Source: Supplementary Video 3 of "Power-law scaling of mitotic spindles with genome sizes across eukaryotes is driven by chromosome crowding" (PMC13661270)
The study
The authors compare spindle and metaphase plate dimensions across eukaryotes, and in human cells they change the amount of chromatin, the microtubules or the external forces to ask what sets those dimensions.

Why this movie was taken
It belongs to an experiment that varies how many chromosomes are in the metaphase plate of a diploid human RPE1 cell. The motor CENP-E (kinesin-7) was inhibited for about 1 h (80 nM GSK-923295), which leaves a few chromosomes at the spindle poles; the inhibitor was then washed out to reactivate CENP-E. CENP-A–GFP marks centromeres and centrin–GFP marks centrioles; both are in the same channel, coloured by depth (16-colour table), so colour means z position, not protein. DNA is stained with SPY650-DNA (cyan in the caption, but grey-white in the frames). Microtubules are not labelled. Single panel, maximum projection of the whole lattice light-sheet z stack, one frame every 10 s, clock 00:00 to 19:50 (min:s). Scale bar 5 µm.

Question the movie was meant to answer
After inhibitor washout, do chromosome positions, the shape and size of the chromosome mass, and the centriole positions change, and if so how and when?

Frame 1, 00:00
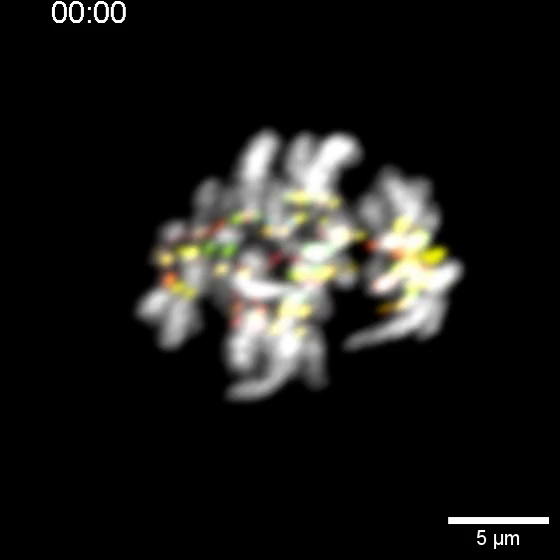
This human RPE1 cell is in mitosis, with chromosomes split between the spindle's middle and its poles. Each chromosome carries a CENP-A-marked centromere, where the kinetochore assembles and binds spindle microtubules, which are unlabelled here; centrin-marked centrioles sit within the centrosomes that organise the poles. In other work, dynein draws early-attached chromosomes poleward, and CENP-E, a plus-end-directed kinesin at kinetochores, helps bring polar chromosomes to the equator, where end-on attachment and polar ejection forces on the arms hold them. Inhibiting CENP-E strands some of them. Washout now tests whether they congress, and whether the growing plate changes its own dimensions or the distance between poles.

At the start, the cell has a loose central mass, its arms splaying outward on both sides of the spindle axis, and a separate cluster at one end whose centromeres gather around a compact bright signal, probably the centrioles, while the arms radiate away. That is the arrangement expected when kinetochores are held near a pole. A smaller group at the opposite end is probably polar too, though it overlaps the central mass and its centrioles cannot be told from centromeres. Centromeres in the middle are scattered over several micrometres, so alignment is far from complete.

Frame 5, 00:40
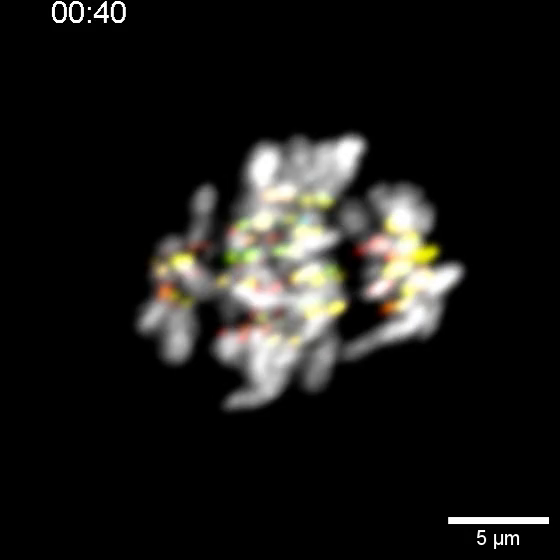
The central chromosomes are being drawn together toward the equator, while the polar groups have barely begun to move. A pair of CENP-A spots on the side facing the smaller polar group shifts inward by about 1 µm in 40 s. The pair stays split roughly along the spindle axis, so these are probably sister centromeres pulled toward opposite poles by end-on microtubules. Neighbouring chromosomes close in too, making the central mass narrower along the axis and leaving clear gaps on both sides. This could be reactivated CENP-E, but length changes in already attached kinetochore fibres would look similar.

The smaller group now stands apart from the centre, which strengthens the case that it is polar. Both groups keep their centromeres gathered poleward, so no chromosome has clearly left a pole. The compact signal thought to be centrioles shifts only slightly inward, too little to call spindle shortening.

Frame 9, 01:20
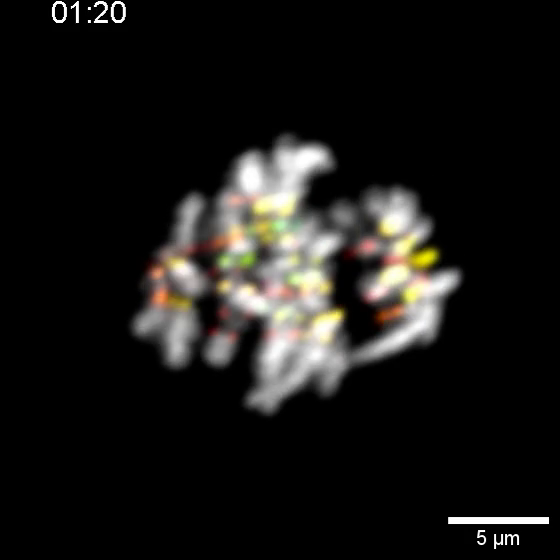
The central chromosomes now slide past one another along the spindle axis rather than tightening further. On one flank, a chromosome's centromeres shift about 1–1.5 µm toward the smaller polar group, its long arm following. On the opposite flank, arms swing a similar distance toward the larger group, mostly after 01:00. Roughly 2 µm/min is within the range known for bioriented chromosomes driven by kinetochore-fibre growth and shrinkage. Tilting of the whole mass could contribute, but centromeres between them do not turn in concert.

One chromosome facing the smaller group has separated from its neighbours, although its CENP-A pair remains split along the axis, so it is probably bioriented but not yet centred. The mass is therefore no narrower overall, which weakens the earlier suggestion of steady compaction.

Both polar groups stay in place, with no clear departures. The probable centriole signal at the larger group also holds still, giving no sign that this pole has moved.

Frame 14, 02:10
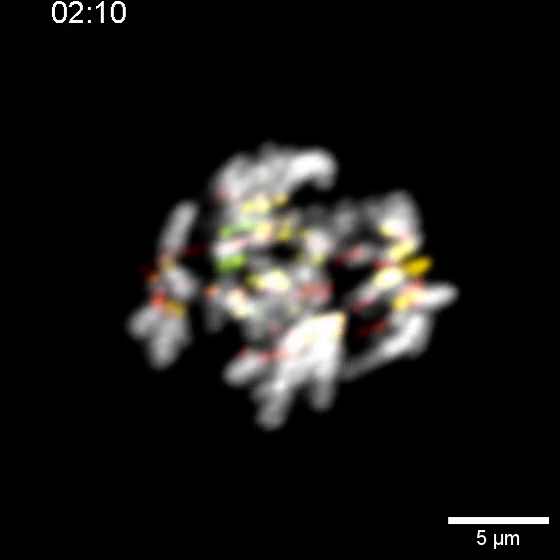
The outlying chromosome on the side of the smaller polar group is now being brought back into the central mass, at roughly 1–1.5 µm in 50 s. Its arm and CENP-A pair travel together and steadily, and the gap beside its neighbours closes. The pair stays split roughly along the spindle axis, which supports the earlier view that it was bioriented but off-centre. Shortening of the kinetochore fibre toward the far pole, with growth of the opposite one, is the likely driver; CENP-E may contribute but cannot be singled out.

Other central centromeres keep shifting independently, and neighbouring arms bundle near the returning chromosome, so alignment is local rather than plate-wide.

In the larger polar group, one centromere pair near the long arm moves inward by about 0.5–1 µm and changes depth. This may be the start of congression, but it has not left the group. The smaller group stays put, and the probable centrioles shift only about 0.5 µm, so pole separation shows no clear change.

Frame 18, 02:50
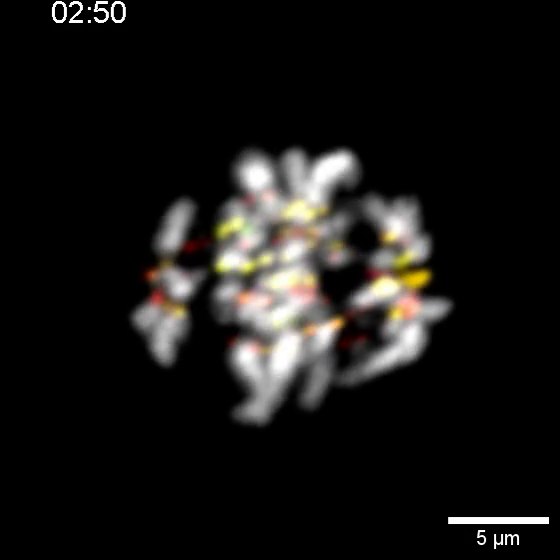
Two chromosomes between the larger polar group and the centre are now moving equatorward, the best sign so far that polar chromosomes may be congressing. The small one near the spindle axis advances about 1 µm in 40 s, speeding up as it goes, and leaves a widening gap behind it. The CENP-A pair near the long arm, flagged earlier, continues inward by about 0.7 µm, still split along the axis. In RPE1 cells studied after the same washout, congression also starts slowly and then quickens; speeds over the final minutes were the same with or without active CENP-E, which mainly sped up the start by favouring end-on attachment (PMC12540835). The movement seen here may therefore come from kinetochore fibres, with CENP-E having helped to start it; the unlabelled microtubules leave this open. Most of the larger group remains behind, and the smaller group stays put.

In the central mass, bundled arms separate and splay away from the spindle axis while several centromere pairs lie along it. That is the expected plate-like arrangement, with kinetochores inside and long arms outside, probably aided by polar ejection forces.

The probable centrioles shift about 0.5 µm, mainly across the axis with their group, suggesting slight pole tilt rather than spindle shortening.

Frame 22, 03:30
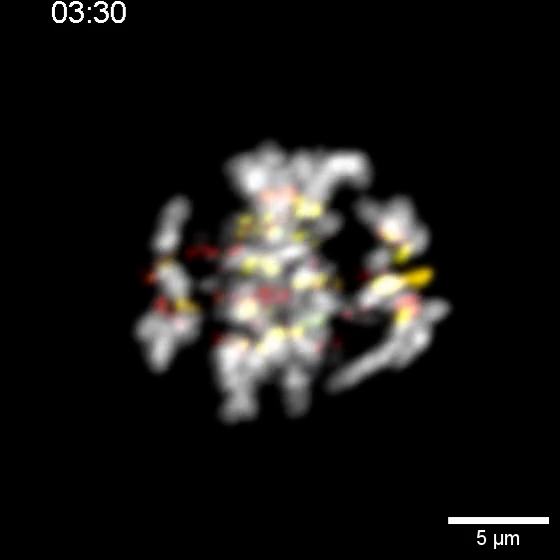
Chromosomes on both flanks of the forming plate now converge on the equator, so alignment is becoming plate-wide. A widely split CENP-A pair facing the larger polar group moves in steadily by about 2 µm, changing depth, while centromeres on the opposite flank move inward by roughly 1 µm. Such opposed, sustained motion suggests kinetochore fibres lengthening and shortening to centre each bioriented pair. The leading pair's spacing narrows from about 1.4 to 1 µm, perhaps through reduced tension, although tilt in the projection could do the same.

Both chromosomes flagged last time keep advancing: the small one merges with the central mass, and the pair near the long arm nears its edge. That strengthens the case for congression, with CENP-E a plausible but unproven contributor.

The smaller group now gives its first sign of movement: in one chromosome the CENP-A spot nearer the equator leads inward by about 0.6 µm while its sister follows by less, so the pair begins to open along the axis. Most polar chromosomes remain clustered, and the probable centrioles barely shift, so the plate is gaining chromosomes without detectable movement of the poles.

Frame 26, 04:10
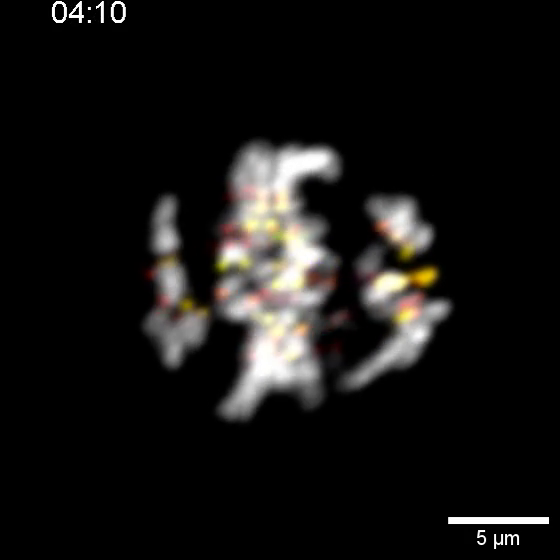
The central chromosomes are gathering into a more plate-like column, but they are still jostling rather than settling. At both ends of the mass, long arms draw closer together: a curved arm facing the larger polar group swings in by about 1.5 µm, and two arm bundles at the opposite end join at their bases while their tips splay outward. A CENP-A pair facing the smaller polar group also moves inward, joining the mass by 04:10.

Another central pair goes the other way, travelling about 1.5 µm toward the smaller group, mostly before 04:00, and then slowing. It stays split along the axis and drags chromatin with it, leaving the middle nearly as wide as before. This directed run and pause fits kinetochore-fibre length changes on a bioriented chromosome, so alignment is not yet plate-wide.

In the smaller polar group, the chromosome that had begun to open keeps going: its leading CENP-A spot advances another 0.5 µm and the pair stretches to about 0.9 µm along the axis, nearly 3 µm from its pole. In other work after the same washout, nearly all polar pairs were bioriented about 2.5 µm from the pole (PMC12540835), so this one has probably made end-on attachments to both. The rest of both groups stays put. The probable centrioles barely move.

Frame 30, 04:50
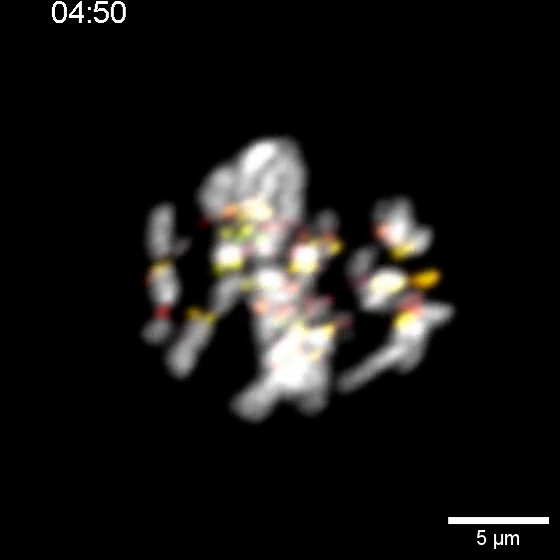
The two ends of the central mass now slide in opposite directions along the spindle axis, each with its neighbouring chromosomes together. One end shifts about 1.2 µm toward the smaller polar group and the other similarly toward the larger, their CENP-A signals moving with the arms. The forming plate therefore looks sheared or tilted. Both poles barely move, so whole-spindle rotation is unlikely. Regional coupling of kinetochore fibres, perhaps through bridging microtubules or crowded arms, would fit.

Between the ends, centromeres facing the smaller group move in about 1.7 µm within 30 s, then stop, while the pair that ran outward earlier stays out. The middle has become looser, with gaps between chromosomes.

In the smaller polar group, the chromosome with the stretched pair swings its arms clear of its neighbours and now stands apart from them. Its CENP-A pair, still split along the axis, advances only about 0.4 µm, leaving the nearest remaining centromere about 1.5 µm or more behind. It has left the cluster and is congressing slowly; its apparent contact with the plate could be overlap in the projection.

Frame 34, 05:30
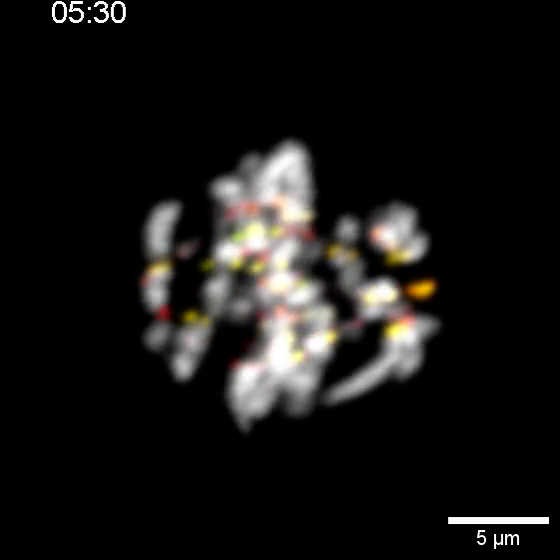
The forming plate is straightening while individual chromosomes still move between it and the poles. The end that leaned toward the smaller polar group swings back by about 1 µm, mostly after 05:00, and arms at the other end turn more across the spindle axis. The shear was therefore temporary, as expected while kinetochore fibres are still adjusting their lengths.

From the larger polar group, a dim chromosome moves inward about 1 µm by 05:10, then stalls. Reactivated CENP-E may have helped it start, though other kinetochore forces could carry it. It stops beside a chromosome whose axially split CENP-A pair drifts poleward by about 0.5 µm, opening a gap from the plate. The two overlap in projection, so contact is uncertain.

The chromosome that left the smaller group pauses. Its pair neither advances nor falls back to the cluster, as a bioriented chromosome might when the pulls on its two sisters balance.

The probable centrioles move about 0.5 µm, mainly across the axis with nearby polar chromosomes, again favouring slight pole tilt over spindle shortening.

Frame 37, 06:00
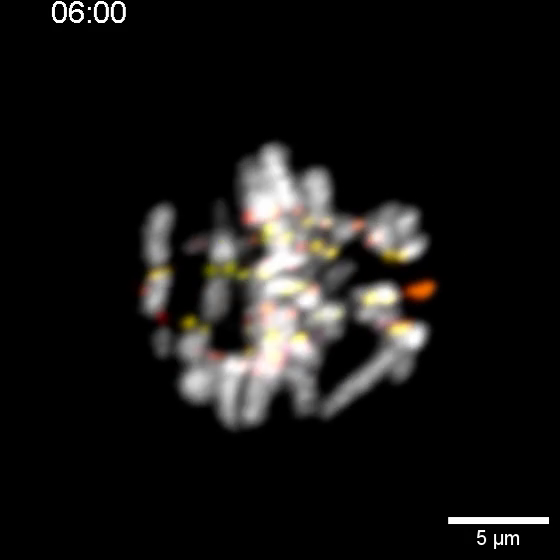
Chromosomes on the larger polar group's side are converging on the equator again. The axially split CENP-A pair that had drifted poleward reverses and advances about 1 µm, mostly after 05:40, closing its gap with the plate while the dim chromosome that overlapped it lags behind. Another chromosome on that flank moves in by nearly 1 µm. Coordinated kinetochore-fibre shortening and growth would explain these reversals; CENP-E may help but cannot be isolated.

The opposite flank is less settled. One chromosome now stands clear of the plate as its neighbours draw away and it stays behind. Beside it, the chromosome that left the smaller group swings its arms in until they meet arms at one end of the plate, but its CENP-A pair hardly moves, so this is arm motion rather than further congression.

In the larger polar group, a CENP-A spot emerges about 1 µm inward from its cluster, possibly an early kinetochore capture, though its sister is uncertain. Most polar chromosomes stay put. The probable centrioles hold their positions, with no sign of spindle shortening.

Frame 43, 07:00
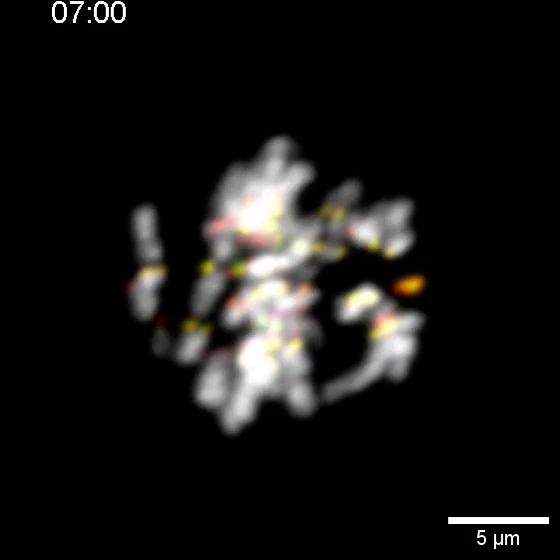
The forming plate is tightening on the side facing the larger polar group. The dim chromosome that had lagged there merges with the mass by about 06:50, probably the third from that group to arrive, a neighbouring centromere-bearing chromosome moves in by about 1 µm, and an arm standing apart at one end joins the others by 06:30. That end and its centromeres also lean toward the smaller group, probably as kinetochore fibres readjust.

The CENP-A spot that emerged from the larger group advances until about 06:40, then appears as an axially split pair with its arm trailing to one side. If this is the same chromosome, the split favours biorientation, though CENP-E's contribution remains unproven. On the opposite flank, a chromosome nears the plate, then its outer CENP-A spot springs back nearly 1 µm by 07:00.

Two chromosomes from the smaller group edge toward the equator by about 0.4 µm each after 06:30: the one that had paused, and behind it a dim one whose centromere had until now stayed near the pole. The third, nearest that pole, stays.

The probable centrioles shift about 0.5 µm the same way, favouring whole-spindle drift over shortening.

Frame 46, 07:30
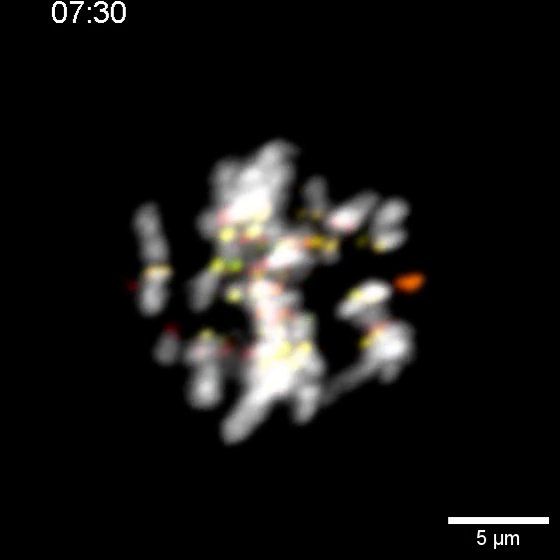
The middle of the plate is now compacting along the spindle axis while a first chromosome from the smaller polar group reaches it. That chromosome's CENP-A pair, after its long pause, advances about 0.7 µm to the plate's flank, mostly between 07:10 and 07:30, and the dim one behind it follows by about 0.5 µm. Chromatin on the same side draws in by more than 1 µm, mostly by 07:20, and the waist narrows from about 4.5 to 3 µm. One CENP-A spot on that edge instead drifts outward by about 0.5 µm, so not every kinetochore is settling.

Two pairs show sister kinetochores moving out of step. Beside the plate facing the larger polar group, a dim chromosome advances about 1 µm: its leading CENP-A spot moves first and stretches the pair, then the trailing one catches up. That suggests pulling by a shortening kinetochore fibre on a bioriented chromosome. On the opposite flank, the pair whose outer spot had sprung back stays stretched until 07:20, then closes from about 1.6 to 0.9 µm, probably as tension drops.

In the larger polar group, one chromosome's body swings away from its neighbours by over 1 µm, but its centromere advances only about 0.3 µm. The probable centrioles stay put while the plate narrows.

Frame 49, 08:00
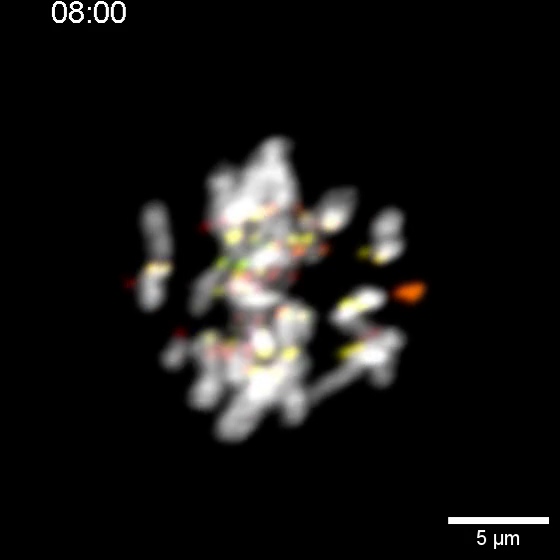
Chromosomes from both polar groups are advancing while the middle of the plate loosens, so congression and plate compaction are not moving in step. In the larger group, the chromosome trailing a long arm now moves centromere-first: its CENP-A signal advances steadily by about 1 µm and comes to lie more along the spindle axis, with the arms behind. That points to force at the kinetochore, from CENP-E or end-on fibres. Nearer the plate, the chromosome whose body had swung out of that group now brings its centromere in by about 0.7 µm, and an axially split CENP-A pair moves in too, though overlapping centromeres make that pair harder to follow.

The waist that had compacted opens after 07:40. A chromosome with a split pair bulges toward the larger group, leaving a gap behind it, so the narrowing was partly transient. On the opposite flank, the chromosome that left the smaller group first is joining the plate, its chromatin forming a bridge to the dim one behind it, whose CENP-A spot advances about 0.5 µm. Only one chromosome now remains beside that pole.

The probable centrioles shift about 0.5 µm across the axis, with the neighbouring polar chromosome, showing no spindle shortening.

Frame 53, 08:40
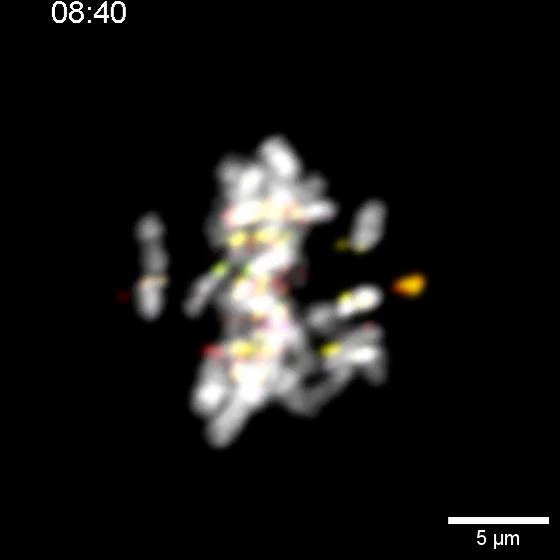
Outlying chromosomes are now joining the plate from both flanks, so the central mass tightens toward the equator. The dim chromosome from the smaller polar group makes its main run after 08:10, its CENP-A spot covering about 1.4 µm in 30 s and reaching the plate's edge by 08:40. Opposite, the chromosome that had swung out of the larger group arrives as well, its centromere moving in by about 1 µm and its arm swinging against the plate. Centromeres between them gather inward and the gap at the waist fills. Kinetochore fibres centring bioriented pairs would explain this convergence.

Two more chromosomes in the larger polar group advance with their centromeres, by about 1 µm each. One, with CENP-A on its equatorial side, moves mostly after 08:20; the long-armed one moves more steadily. This strengthens the case for kinetochore-driven congression, with CENP-E plausible but unproven. Between them, another chromosome swings an arm toward the plate while its centromere stays put, so that is not congression.

The smaller group is thus down to one chromosome, still beside its pole. The probable centrioles move only about 0.3 µm, across the axis, so the plate narrows without that pole visibly approaching.

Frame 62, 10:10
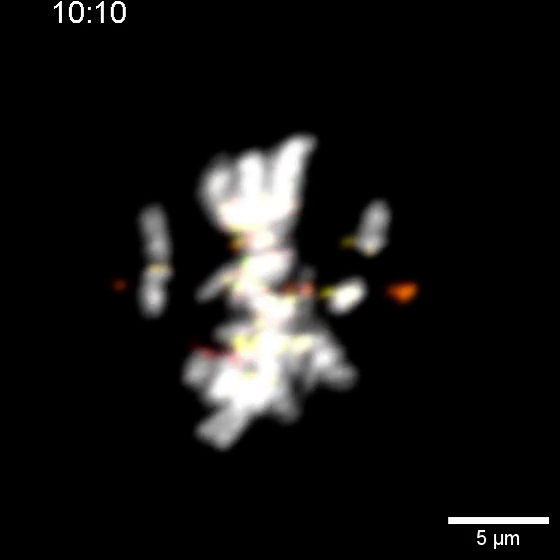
The larger polar group loses its long-armed chromosome to the plate, a congression clear from start to finish. Its CENP-A signal moves in by about 1.5 µm, opening into an axially split pair about 1.3 µm apart by 09:10, then closing up as the arms follow by 10:00. That stretch suggests end-on pulling on a bioriented pair; CENP-E may have helped to start the journey, but remains unproven. The chromosome nearest the pole advances about 1 µm, centromere first and mostly before 09:00, then slows.

At one end of the plate, protruding arms withdraw by nearly 2 µm and fan outward beyond the centromeres, as polar ejection forces would favour. The middle also narrows, although one axially split pair swings out by over 1 µm toward the larger group, so oscillation continues.

Three chromosomes are still off the plate: two from the larger group, one of them slow to advance, and the last of the smaller group. A faint spot persisting poleward of the latter is probably the other centriole; its projected distance from the first is now about 14.2 µm, slightly more than before. The recently arrived dim chromosome from that side keeps its CENP-A at the plate's edge.

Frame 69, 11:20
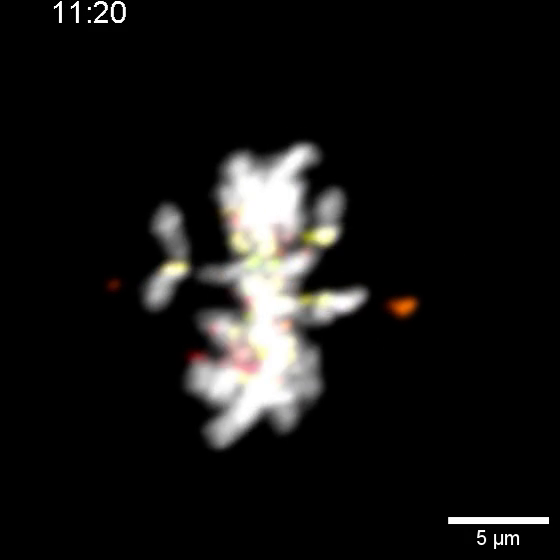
The last polar chromosomes are now congressing from both sides, each led by its centromere. In the larger group, the short chromosome that had lagged hardly moves until 10:20. Its CENP-A pair then travels about 1.6 µm to the plate's edge, slowing after 10:40, with its arm in tow. The chromosome nearest the pole moves its centromere in by about 1 µm while its arm tip stays behind. It lengthens until it meets the plate, at least in projection, as expected if the kinetochore pulls against arm drag.

The last chromosome of the smaller group bends into a V with CENP-A at the equatorial apex. Its centromere advances in two steps, about 0.8 µm in all, the first clear sign of kinetochore-directed force on it. CENP-E or end-on fibres could supply it.

Protruding arms at both plate ends draw in by 1–1.5 µm, although one chromosome bulges toward the smaller group. The larger group's centriole shifts about 0.7 µm across the axis, and the projected pole separation edges up from about 14.2 to 14.4 µm, a step no larger than the scatter between single frames.

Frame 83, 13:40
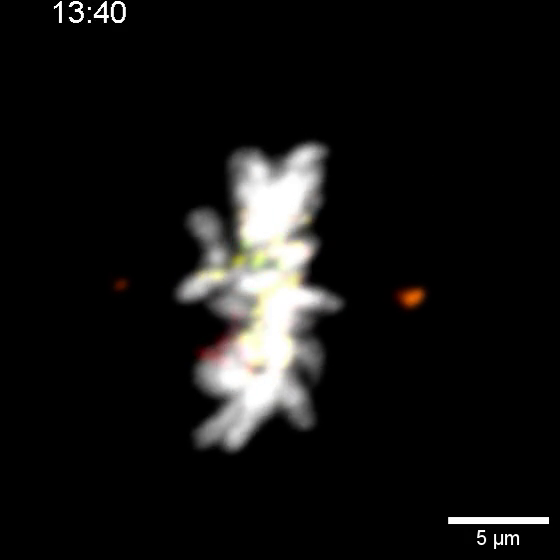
The plate has now taken in the larger polar group, and the last chromosome of the smaller group is arriving. On the larger group's side, both remaining centromeres merge with the plate by about 12:10; the short chromosome's arm folds in after them, while the pole-nearest one's arm tip trails, withdrawing about 1.6 µm relative to the spindle. Opposite, the lone V-shaped chromosome advances about 1.3 µm relative to the poles, centromere leading, with a brief stall around 12:10–12:30. Its CENP-A signal draws out along the axis as it nears the plate, suggesting end-on pulling. CENP-E may have helped it leave the pole, but remains unproven.

The plate still adjusts: a chromosome facing the smaller pole withdraws into it by 12:10, and at one end an arm bows toward the larger group's pole, then falls back after 12:50. Near that end, the dim chromosome that came earlier from the smaller group keeps its centromere outlying on the opposite flank.

The probable centrioles both drift about 0.4 µm the same way, keeping roughly 14.4 µm apart, and the plate's length stays near 15 µm, arms included. The chromosomes added in this interval have not visibly lengthened either one.

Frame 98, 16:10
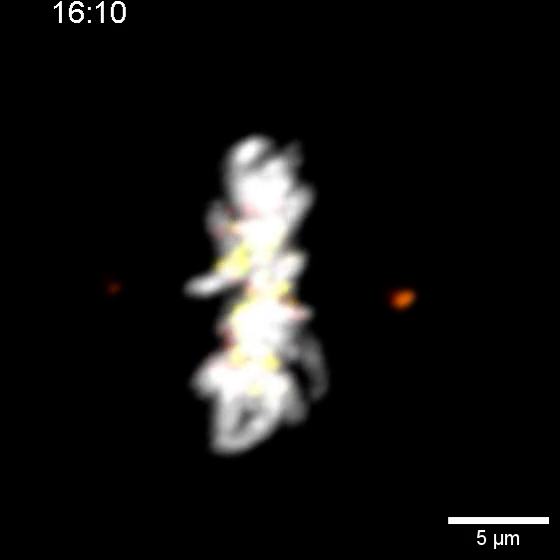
The last chromosome from the smaller polar group is being incorporated, centromere first. Its CENP-A signal moves in by about 0.7 µm in 50 s, at least as fast as its earlier advance, and merges with the plate's centromeres by 14:30. One arm folds in at the same time, but the other still points poleward at 16:10. Kinetochore alignment therefore comes first, with arm drag or crowding probably holding the arm out.

The rest of the plate keeps adjusting. The outlying CENP-A signal on the same flank draws in, while across the plate another centromere sits out at 14:30–15:00, then returns about 1 µm, as an oscillating bioriented pair would. Arms facing the larger group's pole partly withdraw, yet one near the plate's end bows out again. Splayed arms at both ends close together, then reveal gaps again.

The probable centrioles drift together by 0.3–0.4 µm and stay 14.1–14.6 µm apart; the fainter one briefly splits into two spots around 14:10–14:40, probably the two centrioles of that pole. The plate remains 15–16 µm long, so its flanks tidy up without visible spindle-length change. CENP-A has not segregated, so the cell remains before anaphase.

